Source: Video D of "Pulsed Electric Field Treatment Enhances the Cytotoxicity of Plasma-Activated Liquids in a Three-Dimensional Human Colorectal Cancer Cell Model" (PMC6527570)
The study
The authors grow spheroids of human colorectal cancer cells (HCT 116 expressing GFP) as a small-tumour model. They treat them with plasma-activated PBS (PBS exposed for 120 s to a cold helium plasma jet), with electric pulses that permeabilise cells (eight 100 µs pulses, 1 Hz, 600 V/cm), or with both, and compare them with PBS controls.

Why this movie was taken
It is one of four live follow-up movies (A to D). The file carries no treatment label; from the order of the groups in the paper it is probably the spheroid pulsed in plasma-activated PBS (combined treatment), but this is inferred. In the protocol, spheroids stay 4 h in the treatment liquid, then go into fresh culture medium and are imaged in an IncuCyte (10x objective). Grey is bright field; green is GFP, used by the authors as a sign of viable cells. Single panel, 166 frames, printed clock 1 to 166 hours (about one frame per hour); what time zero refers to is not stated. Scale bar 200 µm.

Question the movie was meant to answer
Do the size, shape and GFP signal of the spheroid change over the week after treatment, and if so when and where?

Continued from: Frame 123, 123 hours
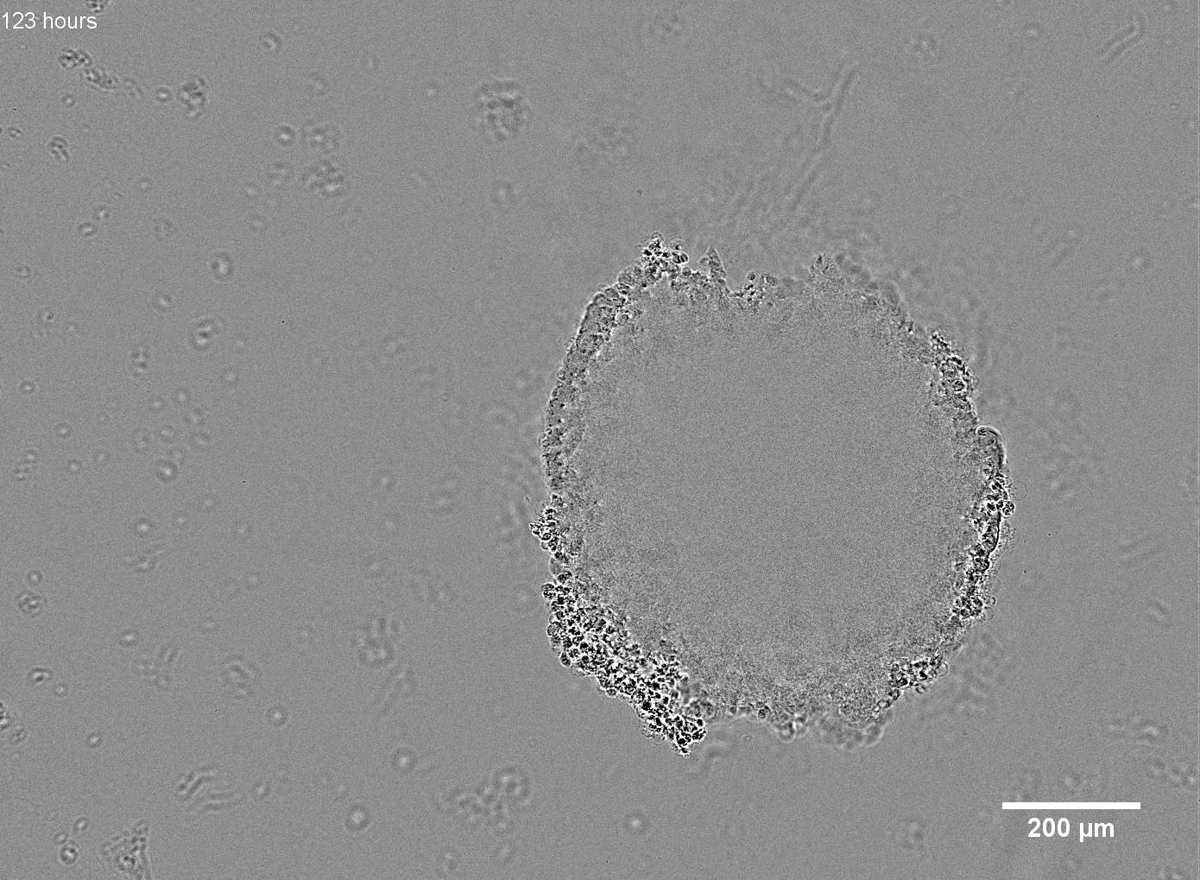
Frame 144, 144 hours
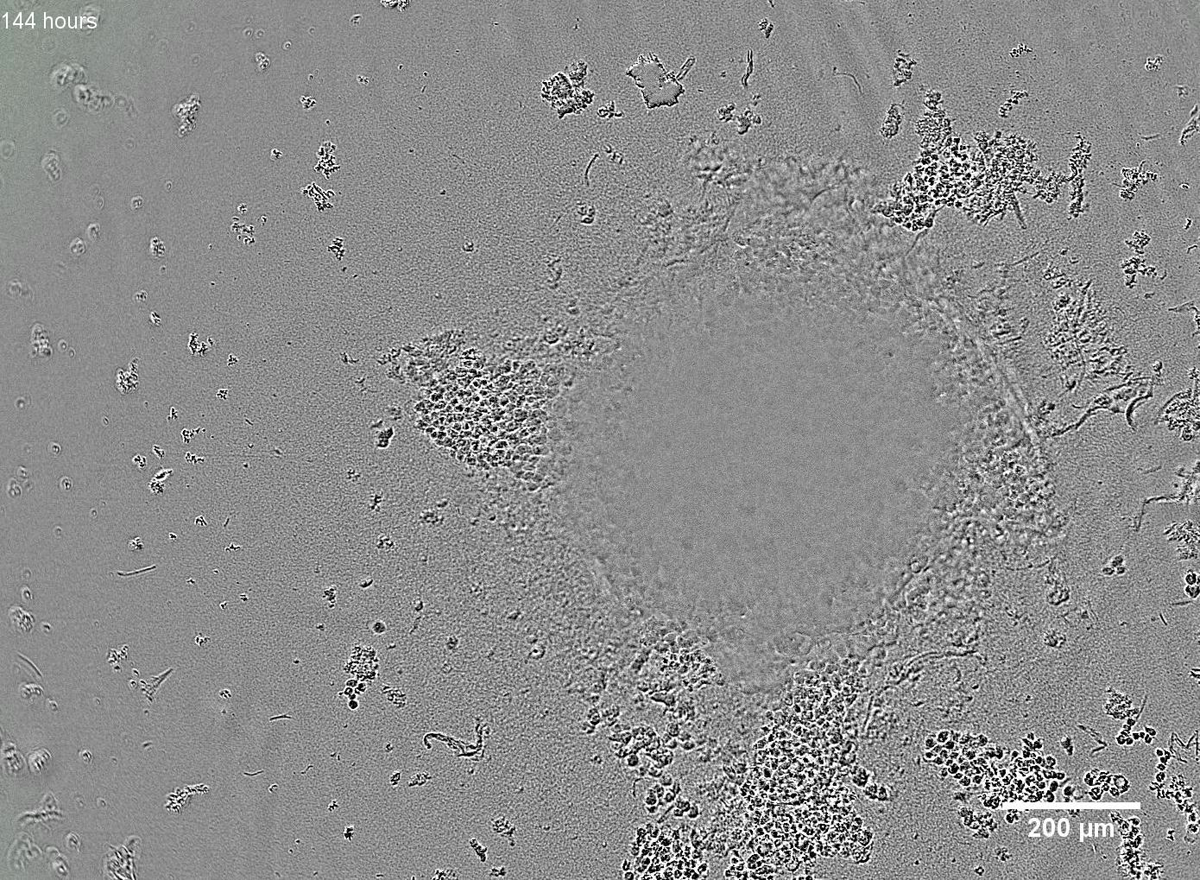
The remnant sheds part of its shell in a single hour, between 141 and 142 h. Through 141 h it settles only slightly and its rim clumps keep their order; one frame later, aggregates of rounded, granular cells up to about 0.3 mm across lie beyond the old margin on several sides, and the largest rim clump is no longer recognisable in its old place. So sudden and multidirectional a change does not fit outgrowth: the cells are neither spread nor GFP-bright.

The background fluorescence lost over the earlier days returns in the same frame, here and in all three companion wells, as it did when medium was first added. The medium was therefore probably renewed, and liquid flow broke up a shell whose matrix and residual junctions days of digestion had weakened. In a companion well the dead shell falls apart in the same hour, while the living GFP-bright core inside it stays whole; the bright control-like spheroid also keeps its margin. Cohesion that survives disturbance thus seems to need living cells.

Focus now lies near the well bottom, which blurs the central mass and may reveal debris already there, so the amount shed is uncertain. A central body persists, so disintegration is incomplete. The scaffold resisted slow packing, yet is mechanically fragile.

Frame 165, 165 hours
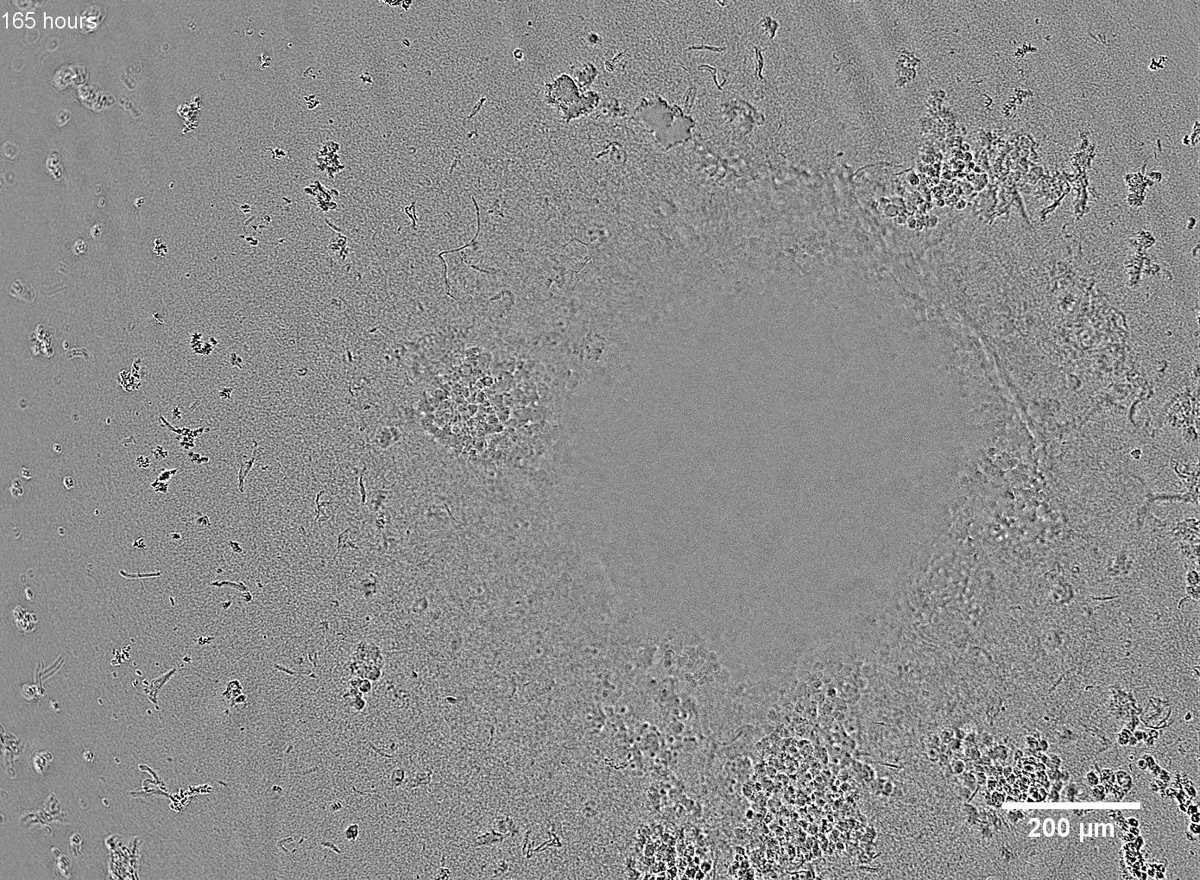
The spheroid remains a dead-looking, GFP-free remnant, and the sudden breakup of 142 h does not continue. The detached aggregates of rounded cells stay in nearly the same places through this interval without spreading or migrating outward, as expected of inert material resting on the well bottom. Their cells gradually lose contrast while some nearby deposits stay sharp. Lysis and self-digestion may contribute, but drifting focus also blurs the rim, so neither this nor further shrinkage can be judged. The weak background glow of fresh medium fades again, as it did after the first medium change, and never takes the shape of cells.

Thin strands without detectable GFP appear among well deposits that were already in focus, while an earlier curved strand disappears. They are not outgrowth from the rim, and similar strands drift through companion wells, including those with bright, growing spheroids. Loose debris or fibres are therefore likeliest, though microbial filaments cannot be excluded.

About 155 h, or six to seven HCT 116 doublings, after GFP loss, no bright colony has appeared. Lasting loss of most viable cells is probable, though a few dormant or GFP-negative survivors could remain.

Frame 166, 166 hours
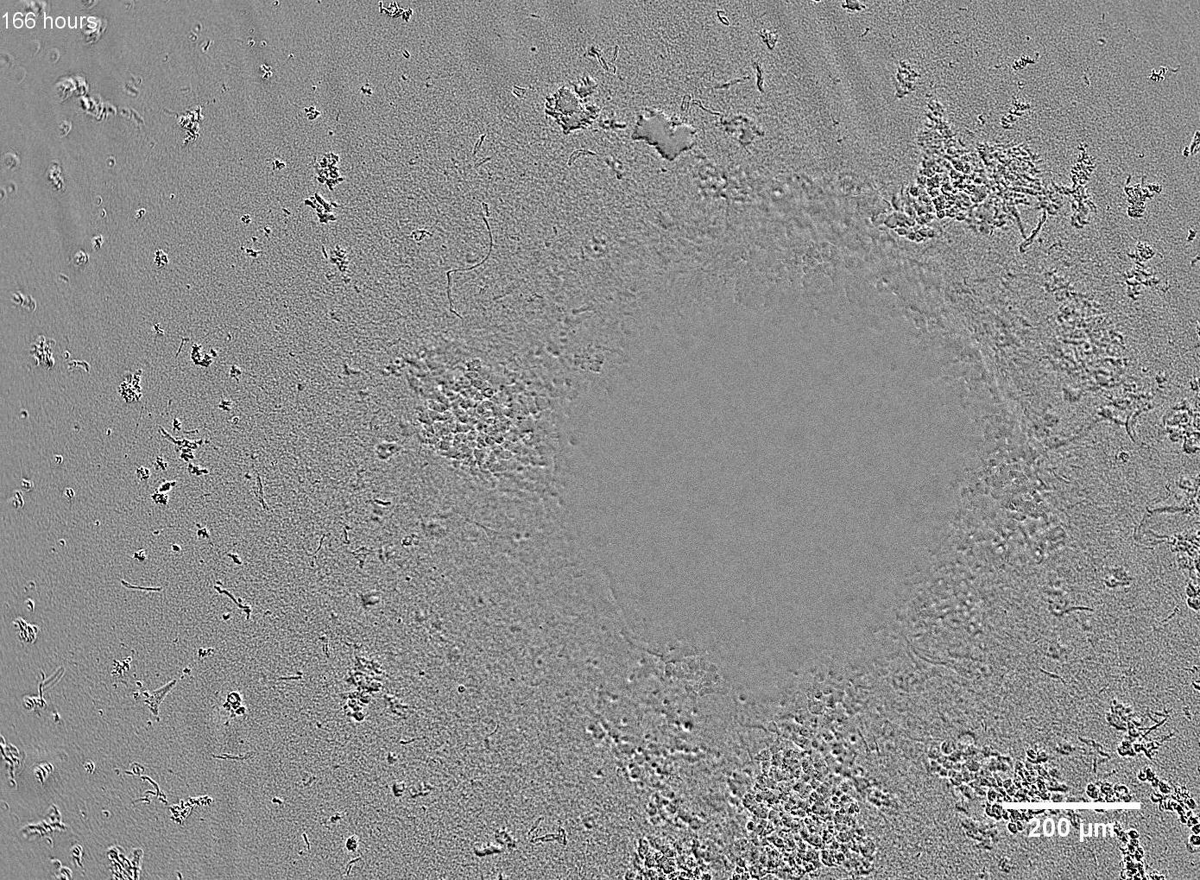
The spheroid ends the week as a GFP-free remnant, with no recovery in this last hour. The detached cell aggregates keep their places beside the central mass. Their rounded cells lose their crisp outlines and look more granular, but deposits across the well change contrast too, so focus explains this better than sudden lysis.

Several thin strands bend or shift by tens of micrometres while neighbouring deposits stay put, including one at the edge of a detached aggregate. They are probably loosely anchored fibres or debris moved by the medium; microbial filaments remain possible, but nothing shows growth from the cells.

Across the movie, GFP was lost from rim to core within hours, followed by slow shrinkage and late shedding. This fits early, widespread membrane failure and then passive decay. Without controls here, the movie cannot assign that to plasma liquid, pulses or both, nor exclude a few dormant or GFP-negative survivors.

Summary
The spheroid is a packed ball of HCT 116 cells, held together by junctions and matrix, in which intact membranes retain GFP. From 1 to 4 h, probably still in the treatment liquid, it stayed cohesive and bright, about 0.6 mm across. At 5 h, when fluorescent medium first surrounds it, the outer shell loosened, rim cells bore clear membrane balloons, and saturated GFP retreated to a core about 0.33 mm wide. By 6 h the mass measured about 0.8 by 0.9 mm, the balloons had grown and even the core was faint. The last central glow disappeared by 12 h. This order probably reflects oncotic swelling and membrane failure spreading from surface cells inward, with weakened adhesion flattening the ball.

No GFP returned afterwards and no cells visibly spread or divided. The remnant shrank ever more slowly, to about 0.70 by 0.75 mm by 123 h, probably by leakage and self-digestion within a passive scaffold. Between 141 and 142 h, when the medium was probably renewed, part of the shell broke off as aggregates of rounded cells, which stayed in place to 166 h.

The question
Yes: size, shape and GFP all change, mostly early. GFP declines from rim to core between 4 and 12 h (frames at 4, 5, 6, 7 and 9 h). The spheroid widens and its edge becomes ragged at 5 to 6 h, then shrinks slowly (13 to 123 h) and apparently sheds part of its shell at 142 h. The movie answers clearly for GFP loss and early shape change, but only partly for late size, because focus near the well bottom blurs the central mass from 142 h. The companion movies show what this is not: one spheroid stays bright, loosens only slightly after the medium change, tightens again and grows, and another loses its shell but keeps a GFP core that regrows. Their treatment labels are also inferred, so the cause here cannot be assigned from the movies alone. GFP loss also does not by itself prove that every cell died.

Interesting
1. The damage became visible only at the change from treatment liquid to medium. All four wells gain background fluorescence at 5 h, yet only this spheroid and one companion break up strongly. The return to medium probably exposed or accelerated injury already done in the liquid. Confidence is moderate that this is the transfer, lower for the mechanism. Imaging every few minutes with a membrane-impermeant dye, and delaying the transfer, would test it.

2. Rim cells ballooned while the spheroid widened and lost GFP. Balloons about 15-20 µm wide at 5 h reached about 35 µm by 7 h and were not seen in the control-like companion. This points to oncosis rather than growth or classical apoptosis, though how much of the widening comes from swelling and how much from junction failure is open. Three-dimensional imaging of volume, E-cadherin and dye entry, with osmotic protection, would separate them.

3. Survival of the core may decide the outcome. In earlier work, plasma-activated PBS alone killed and detached outer cells of HCT 116 spheroids, which then resumed growth at a rate similar to controls (PMC7140060); the companion with a regrowing core resembles this. Here the core too lost its GFP and nothing regrew. If this is the combined treatment, pulses may help injury reach the core. Confidence is low from one spheroid each; replicates with dye depth profiles would test it.

4. The GFP-free remnant kept its order for days, then lost part of its shell in one hour as the medium changed, while living companion tissue held together. Dead shells may be held by matrix alone and fail under flow. Confidence is moderate, since refocusing may have revealed older debris. Matrix staining and controlled shaking would test this; regrowth assays would detect survivors, and microbial staining would identify the late strands.

